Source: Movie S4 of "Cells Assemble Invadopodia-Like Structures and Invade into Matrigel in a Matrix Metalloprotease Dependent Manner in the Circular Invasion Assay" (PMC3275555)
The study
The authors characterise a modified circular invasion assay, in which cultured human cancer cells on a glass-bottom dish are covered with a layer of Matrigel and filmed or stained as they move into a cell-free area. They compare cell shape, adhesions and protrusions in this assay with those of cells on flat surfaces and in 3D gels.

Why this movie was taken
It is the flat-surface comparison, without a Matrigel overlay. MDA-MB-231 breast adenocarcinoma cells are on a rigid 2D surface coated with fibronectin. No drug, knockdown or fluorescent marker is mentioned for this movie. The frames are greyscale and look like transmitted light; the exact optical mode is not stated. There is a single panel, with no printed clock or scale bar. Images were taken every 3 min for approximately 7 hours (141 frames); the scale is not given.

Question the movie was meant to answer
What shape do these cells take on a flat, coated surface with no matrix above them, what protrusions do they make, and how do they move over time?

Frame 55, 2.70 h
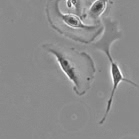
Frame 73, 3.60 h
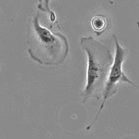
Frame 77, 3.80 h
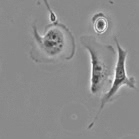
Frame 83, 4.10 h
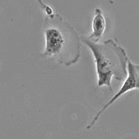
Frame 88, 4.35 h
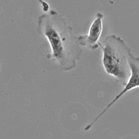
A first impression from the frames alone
Straight strands left behind the upper cell become dotted, and the cell then reverses toward them. Seen: as the upper cell turns away, fine straight lines remain behind its rear at 3.00 h. They appear as roughly parallel, broken lines at 3.20 h and as dots by 3.40 h. From about 3.30 h the new lobe curls around the rear corner on this side, and by 3.80 h its front covers much of that area. The notes do not mention the strands. Established: cells leave retraction fibres, which can fragment or carry vesicles and can support re-spreading. Inference: leftover adhesive strands may give the cell a spatial memory that biases where it re-protrudes. This would be an alternative to free choice of a new front.

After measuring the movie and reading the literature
Strand behind the cell is a swinging tether
A thin beaded strand does hang behind one crawling breast cancer cell before it turns round, but it swings about a fixed foot and lets go before the cell visibly reaches it, and in three other turns of cells in this movie no such strand could be detected.

The first reader noticed straight strands behind the upper cell that became dotted before the cell reversed, and proposed that leftover strands act as a spatial memory. The strands are real. The memory reading is not supported, and its causal tests (cutting the fibre, labelling it, scoring many turns) cannot be run on this movie.

A thin straight line is visible behind the upper cell until about frame 69, with a fainter beaded line nearer the cell. A line detector scores 14-24 in frames 61-65 and 5-8 in frames 68-70, against 0.7-2.1 on clean background.

It is not lying still on the glass. It swings from -15.8 to +8.4 degrees about one point at (67,48). Dropping any one frame moves that pivot by less than 1.5 pixels, and line positions vary by only 0.47 pixels at that row. The upper part moves in step with a refractile body (r=0.93 over 8 intervals), although the line misses that body's centre by 2-5 pixels, so the attachment is inferred. A fixed speck excludes drift.

The lobe appears in frame 69 with its edge 8-9 pixels from the strand's foot. The foot then moves away in frames 70-74, and the lobe covers the vacated spot only in frames 72-73. Visible contact with leftover beads comes at about frames 75-77. Contact through thinner structures is possible.

In 3 of 4 scored reversals, in two cells, a similar rear-corner lobe formed without a detected strand. Synthetic lines of 3 grey levels added to the same ground were picked up, so the search was sensitive outside the bright halo. Ground under the halo was not searched. A fifth turn at frames 137-141 was preceded by a small dark dot where the cell's tail had been, and was not scored. So a visible strand is not necessary for such a turn; whether it influenced this one is untested. Tail shortening came first in 2 of the 4 and cannot be a general trigger.

The source paper uses this movie for flat shape and fan-like lamellipodia. Figure 2 shows fixed staining; the lines in Figure 1D and Movie S2 are micro-tunnels in Matrigel. The nearest paper opened already reports swaying retraction fibres with stationary attachment points on fibronectin. Tracks that this cell line follows, suspended nanotubes in it and footprint-governed reversal are also published. What remains new is one unlabelled example, so I score it low.

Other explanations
1. Strand-guided reversal (first reader): lobe is on the strand side in 1 of 1 strand event, but starts 8-9 px short and the foot retreats ahead of it; 3 of 4 scored turns had no detected strand. Contact by structures too thin to see is not excluded. About 0.12 as a cause here.
2. Tail shortening or loss of cell contact releases the new lobe: tail shortens first in 2 of 4 scored turns (frames 61-69 and 114-120) and not in the other 2, so not general. About 0.3 as a contributor.
3. Spontaneous turning of a fan-shaped cell: compatible with 4 of 4, but compatible with almost anything, and not tested. About 0.45 as main driver.
4. Invisible deposited footprint: untestable here because all vacated ground would carry it. About 0.15.
5. Nanotube rather than retraction fibre: cross-link in frames 61-63; no label; undecided.
6. Migrasomes: bead shape fits, but the tip dot moved about 20 px after frame 69 and there is no marker. About 0.2.
7. Drift, focus or compression artefact: fixed speck still, score far above clean background. Below 0.03.

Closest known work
Nearest: PMC5674152 (opened): migrasomes bind fibronectin through integrin and are 'largely stationary while retraction fibers are often swaying around'. Same: a swaying strand with a stationary adhesive point. Differs: labelled NRK cells, no reversal. Left as new: only an unlabelled example in MDA-MB-231 cells, which is minor.
PMC10431708 (opened): fibroblast membrane tracks with occasional pearling; MDA-MB-231 cells adhere to and follow them. Differs: anchored tracks from another cell type.
PMC8257581 (opened): cells leave footprints and reverse at the edge of visited ground. Same: spatial memory. Differs: micropatterns and conditioned substrates; no visible-strand claim in the passages read.
PMC5591308 (opened): MDA-MB-231 cells joined by suspended nanotubes carrying membrane aggregates. Differs: no reversal.

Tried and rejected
Drift (fixed speck still). Automatic tracing below row 40 and in frames 69-71 was unreliable and automatic dot finding jumped to the cell edge in some frames, so the foot was followed in small hand-placed windows. A raw correlation of strand and body positions (r=0.996) was set aside because both trend with time; step-to-step r=0.93 replaces it. One blank box was dropped. Not run: a line search inside the halo strip, scoring of the fifth turn, and any perturbation.

